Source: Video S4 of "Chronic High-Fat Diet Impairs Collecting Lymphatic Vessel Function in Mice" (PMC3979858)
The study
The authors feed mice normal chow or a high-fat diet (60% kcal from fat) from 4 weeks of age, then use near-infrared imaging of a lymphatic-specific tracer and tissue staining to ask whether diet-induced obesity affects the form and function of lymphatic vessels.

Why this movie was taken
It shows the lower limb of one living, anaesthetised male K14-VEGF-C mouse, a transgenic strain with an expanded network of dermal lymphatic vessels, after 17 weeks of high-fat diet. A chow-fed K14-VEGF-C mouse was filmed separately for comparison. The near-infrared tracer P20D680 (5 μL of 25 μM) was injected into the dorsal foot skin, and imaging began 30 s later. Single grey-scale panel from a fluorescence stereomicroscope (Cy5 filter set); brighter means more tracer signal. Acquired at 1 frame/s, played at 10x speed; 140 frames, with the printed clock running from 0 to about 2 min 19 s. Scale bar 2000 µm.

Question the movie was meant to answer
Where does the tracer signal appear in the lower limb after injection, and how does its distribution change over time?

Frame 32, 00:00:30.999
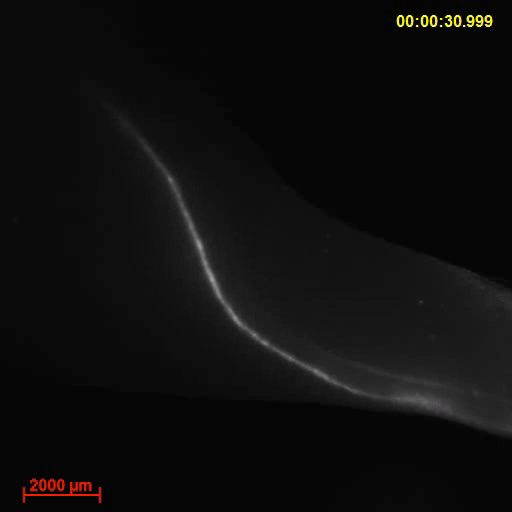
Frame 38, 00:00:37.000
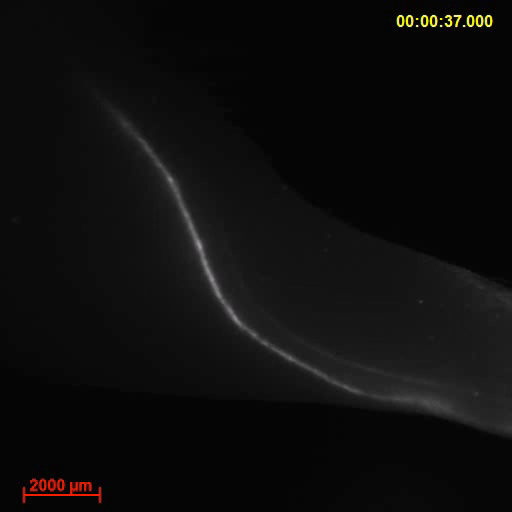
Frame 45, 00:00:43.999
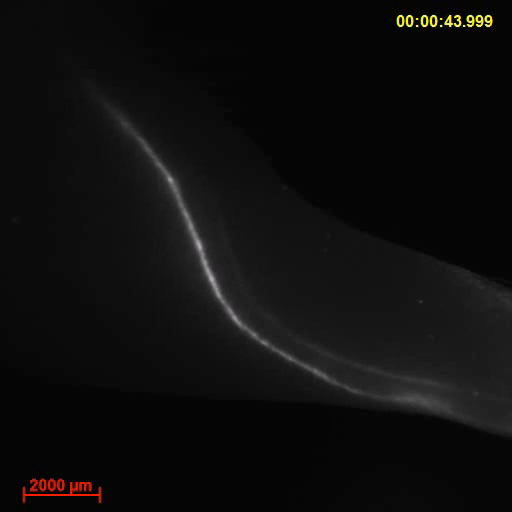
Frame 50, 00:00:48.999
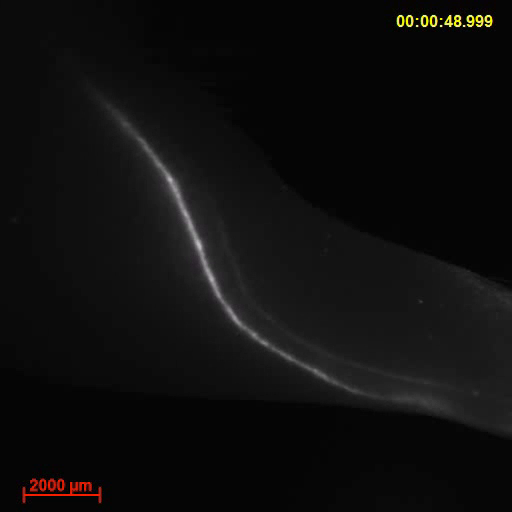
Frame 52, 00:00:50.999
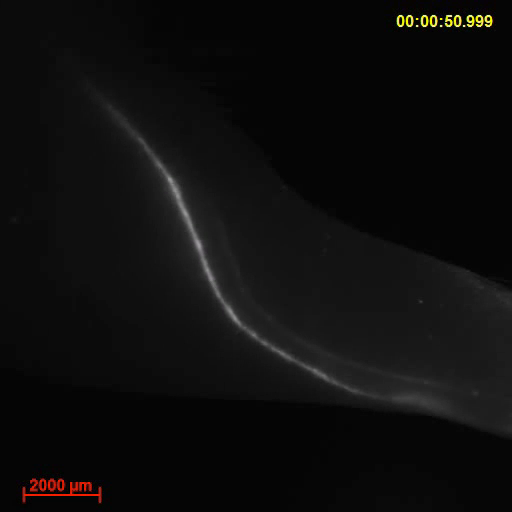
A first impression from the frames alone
Emptying direction varies from event to event rather than switching once. Seen: fronts run body-to-foot at 31-37 s, outward from mid-vessel at 59-64 s and foot-to-body at 72-77, 92-98 and 122-128 s. The summary treats this as an early-to-late change, but at 83-88 s the upper segment empties while a short load persists just above the bend and leaves last, which looks like another body-to-foot sequence. At 121-122 s the upper segment dims just before a new foot-to-body front starts. Inference: several pacemaker sites may compete within a few millimetres, with the leading site changing between beats. Dilution from the foot does not readily explain body-to-foot order.

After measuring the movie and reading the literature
Lymph vessel beats start at changing places
In one obese mouse's leg, emptying of one lymph vessel ran from body to foot once, outward from the middle a few times and from foot to body five times; changing direction is already known for this kind of vessel.

A collecting lymphatic moves lymph by waves of muscle contraction, and tracer dims where a segment empties. The order of dimming therefore suggests where each beat began. Two limits come first. The vessel's fluorescent width did not narrow as it dimmed, so contraction is inferred. And only 1 of 13 beats ran from body to foot over the whole field.

That one beat is clear. At frames 32-37 the front crosses about 10 mm at 2 mm/s, in perfect rank order over 25 positions, and keeps its direction when a frame of timing error is added. Four beats start mid-vessel, that at 60-64 most cleanly. Five, from frame 73 onward, start on the foot side. One early beat spreads bodyward from mid-vessel and two are unresolved. So direction does vary.

Two of the first reader's details are wrong. At 83-89 the foot end leads, and a one-millimetre pocket fills and empties late. The dimming at 121-122 ends a small mid-vessel beat that began at 119.

'Varies rather than switches once' is only partly supported. From frame 32 to 70, 0 of 4 beats are full foot-to-body sweeps, and from 73 all 5 large ones are (p = 0.008, cut chosen afterwards). Counting slopes from frame 14 gives 3 of 6 against 5 of 5 (p = 0.18). The data settle neither a drift nor random variation.

Dilution cannot give body-to-foot or outward order, and dips refill. Sampling and 12-frame compression refreshes do not explain a five-frame sweep that begins off a refresh. Brightness rising ahead of the front suggests squeezed tracer moving into the next segment. Changing starting sites are the best account (about 70%); valve-controlled emptying remains possible (about 20%). Competing pacemakers are untested.

The other movies limit the claim. Body-to-foot order over 2-5 mm occurs in 7 of 15 beats in the chow FVB limb and 3 of 7 in the high-fat FVB limb, but in 0 of 12 in the matching chow K14-VEGF-C limb, where only local stretches run footward. With one movie per group, no diet effect can be claimed.

The source paper reports irregular timing from single-site traces and does not address direction. The nearest study I opened found about 93% body-side starts in mouse popliteal vessels in vivo and switching of the starting end ex vivo; pressure shifts direction in rat vessels. What is left is one further example, with mid-vessel starts inside the field and mostly foot-side starts late.

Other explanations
1. An early-to-late shift of the starting site, from body or middle to foot, with falling tracer load. About 35%, can act together with the best explanation. For: 0 of 4 against 5 of 5 full foot-to-body sweeps; collector signal falls from 63 (frames 41-50) to 21 at the end. Against: 3 of 6 against 5 of 5 when early beats count (p = 0.18); a mid-vessel beat at 119-121.

2. Emptying order set by valves and local release, not by a conducted contraction. About 20%, raised because narrowing was not detected. For: fronts stop near px 165, 250 and 295; a 1-mm pocket fills while its neighbour empties. Against: a five-frame ordered sweep and brightness rising ahead of a footward front.

3. Dilution by unlabelled lymph from the foot. Under 5%. For: gives foot-to-body order. Against: cannot give body-to-foot or outward order; dips refill.

4. Under-sampling at 1 frame/s. About 5% for the main beats. Against: 4-5 frames to cross; most beats 7-15 s apart. Lags under 1 s (for example 107-108) are not reliable.

5. Video compression. About 5% for the main beats. For: refreshes coincide with frames 50, 62, 74, 86, 98, 110, 122. Against: multi-frame slopes, the off-refresh sweep, and the jitter test.

6. Light from the second collector. Under 5%. Its pulses (about 45, 57, 72, 87, 105, 127) have their own timetable.

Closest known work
Nearest: PMC7600536 (opened). Same: mouse popliteal afferent collectors in vivo after a dorsal-foot tracer injection, space-time maps; 92.6% of in vivo contractions start on the body side; an ex vivo example changes starting end between consecutive beats; a switching probability is defined; loss of connexin45 gives alternating sites and short waves. Differs: lean C57BL/6J, 10 min stabilisation, origins mostly outside the field in vivo. Left as new: in one high-fat K14-VEGF-C limb, minutes after injection, mid-vessel starts are seen inside the field, and most late beats start on the foot side rather than the body side.

PMC12148206 (opened). Both directions and rare mid-segment origins; pressure shifts direction; cites 93% retrograde in mouse popliteal and 50:50 in rat mesentery in vivo. Differs: rat vessels ex vivo.

PMC8931217 (opened by keyword). Obesity spared popliteal valves but not mesenteric ones. Differs: valve leak, not direction.

PMC4785392 (opened by keyword). NIR contractility in the mouse flank collector; no match for direction terms.

PMC10692214, PMC10194823: search openings only, not opened.

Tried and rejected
- 83-88 s as body-to-foot: rejected, the foot end leads by about 3.5 frames.
- 121-122 as lead-in to the next sweep: rejected, it ends the 119-121 beat.
- My first reading that all three other movies show the same full mixture: withdrawn. S3 has no full-length body-to-foot beat (0 of 12).
- My first reading of 114-116 and 119-121 as footward beats: withdrawn. The first is unresolved and the second starts mid-vessel.
- Early-to-late trend as established: rejected (p = 0.18 with all beats).
- Narrowing of the vessel as proof of contraction: not found; resolution too poor to count as evidence of absence.
- Diet effect: one movie per group, different fields for FVB; untestable.
- Off-vessel null: contaminated by scattered light.
- Automatic labels split sweeps into pieces, so they were read with the maps and traces.

